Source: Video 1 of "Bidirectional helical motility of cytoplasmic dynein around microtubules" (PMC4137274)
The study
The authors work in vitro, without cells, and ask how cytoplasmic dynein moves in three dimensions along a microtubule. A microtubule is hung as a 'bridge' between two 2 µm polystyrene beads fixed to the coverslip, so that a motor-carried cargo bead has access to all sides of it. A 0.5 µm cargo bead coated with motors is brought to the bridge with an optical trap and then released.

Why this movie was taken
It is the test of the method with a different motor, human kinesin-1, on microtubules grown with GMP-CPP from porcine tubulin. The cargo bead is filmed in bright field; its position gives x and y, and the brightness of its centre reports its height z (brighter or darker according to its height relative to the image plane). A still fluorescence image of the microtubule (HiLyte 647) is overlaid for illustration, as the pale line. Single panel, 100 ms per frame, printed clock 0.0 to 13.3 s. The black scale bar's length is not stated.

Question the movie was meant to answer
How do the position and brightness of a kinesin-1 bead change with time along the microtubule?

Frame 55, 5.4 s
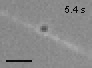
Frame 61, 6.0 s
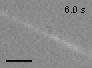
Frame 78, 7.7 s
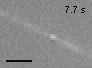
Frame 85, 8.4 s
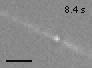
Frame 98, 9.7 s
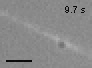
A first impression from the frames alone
Half a turn packed into a short stretch, between a slower quarter turn and none. Frames: from over the line (1.5 s) to far out on the left (5.7 s), the bead turns about a quarter over roughly 1.8 µm, close to a supertwist rate. It then goes from left flank to bright over the line to dark right flank, about half a turn or somewhat more, in about 1.5–1.6 µm (5.7–9.7 s). Both sideways shifts, at 6.4–7.2 s and 9.1–9.7 s, go to the right although one is dark-to-bright and the other bright-to-dark, so a fixed image offset between bright and dark cannot produce both. Inference: bead angle is not a simple readout of lattice twist. It may lag and then catch up as motors bind and release, or motors may occasionally step sideways. The overall pitch of about 6 µm would then average very different rates.

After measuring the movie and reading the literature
Kinesin bead circles its track unevenly
In the one kinesin-1 run filmed, the bead does not turn around its microtubule at a steady rate: it turns slowly, then faster than the lattice twist predicts, then slowly again, but the half turn that was picked out is not clearly faster than the stretch just before it.

A motor that keeps to one protofilament should carry its cargo around a 14-protofilament microtubule once every 6.4 µm. The reader saw this kinesin-1 bead make a slow quarter turn, a fast half turn, then none. I tracked the bead in this single run to test that.

Two parts of the contrast fail. Once the axial image offset is corrected, the bead turns at 89 degrees per µm (73-99) as it climbs to the left flank, and at about 78 (71-88) in the swing over the bright side to the right; the first was the slower in only 15% of bootstraps. Only the stretch under the line is slow, 40 (27-60). And after 9.7 s turning slows but does not demonstrably stop: 40 degrees per µm (25-48), or near zero only with an additional break point. The 'half turn' itself is 98-148°.

What survives is a turning rate that varies about two-fold, slow-fast-slow, around the supertwist's 56. A helix of constant rate is rejected: it fits worse by 41 cost units, against at most 11 in 40 simulated constant-rate runs. With the axial offset corrected the gap shrinks to 26-32 but keeps its sign in every variant, including fits that ignore brightness. The reader's optical argument also holds: the two sideways shifts are about -2.0 and -2.1 pixels at opposite brightness changes, so no fixed sideways offset produces both.

The cause is untested. Several motors on different protofilaments, handing the bead from one to another, is the likeliest reading, because departures last seconds while jitter is about 30 nm. But motor number is unknown, no binding event can be seen, and the slow stretches fall where the brightness is saturated. A change in protofilament number, bridge twist, rare side-stepping or residual measurement error remain. Several beads on one bridge, at one and many motors per bead, with calibrated height, would decide; these files cannot.

The paper gives only the mean pitch in the passages read, but its one readable kinesin-1 trace shows a bead staying on one side for about 4 µm and then crossing in 1-1.5 µm. The same group later reported kinesin-1 teams rotating a bead at a wall without forward motion, and kinesin-6 beads show rotation that pauses and reverses. The other movies are dynein and no test. This is a modest, real unevenness in one bead, of a known kind, and smaller than first described.

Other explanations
1. Measurement: nonlinear brightness, image offset or a misplaced axis. For: the calibration saturates below -250 nm, flanks are as dark as the underside, dark images are shifted axially, and correcting that shift reduced the advantage of variable rates from 41 to about 26-32. Against: position alone, without brightness, still rejects constant rate by about 15-20 cost units (not calibrated against a null). 0.2 as the whole explanation.
2. Protofilament number changing along this microtubule (a 13-protofilament lattice is almost straight). Against: 96% of GMP-CPP microtubules have 14, and more than one change is needed. 0.1.
3. Loose tether and Brownian swinging. For: a single stalk is flexible. Against: jitter is only about 30 nm while departures last seconds. 0.1.
4. True side-stepping, an obstacle, or twisting of the bridge. For: the middle is faster than the supertwist. Against: dimeric kinesin-1 keeps to one protofilament and there is no clear axial pause, 329-366 nm/s in the swing against 441 overall. 0.15.
The optical trap might explain the change at 1.4-1.5 s; its switch-off time is not given in the passages read.

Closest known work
Nearest: PMC4137274 (source, opened): a kinesin-1 bead plotted with a long hold and a quick crossing, not discussed. Left as new: only numbers for the rate in this one run.
PMC6783262 (opened, passages; same group, later): 77% of kinesin-1 team beads rotate to the top at a wall with no forward motion. Same: turning separate from forward motion. Differs: forced by an obstacle.
PMC7876049 (opened, passages): kinesin-6 team beads on suspended microtubules, rotation fluctuates, pauses and reverses. Differs: a side-stepping motor with 0.8-2.1 µm pitch.
PMC9767927 (opened, passages): gold rods; kinesin-1 control on a long-pitch path, angle per distance not analysed in the passages read.
PMC3088656 (opened, passages): simulated cargo with several kinesins binding and unbinding; no helical angle in the passages read.
PMC4569553 (abstract only): microtubule rotation in gliding assays.

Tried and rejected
Constant-rate helices, fixed and free pitch, with free axis, radius, dark-bright sideways offset and cubic brightness curve: rejected. The simulated null used 40 runs, no axial offset, and one set of knots chosen by eye. A fixed 115 nm/px (3 µm bar) supertwist: worse fit. My own earlier '17 deg/µm at the end' did not survive: with one knot fewer it is 40 (25-48). Curvature of the last stretch: frames 98-134 bow 0.25 ± 0.32 px against 1.10 expected for a centred supertwist, end-to-end 0.03 ± 0.32 against 2.55 if 30° off; but frames 105-134 (-0.14 ± 0.23 against 0.73) point the same way while frames 111-134 (0.22 ± 0.21 against 0.55) only weakly exclude it. Brightness still falls in frames 98-110, which speaks for some turning there. Handedness not judged, because camera parity is unknown.

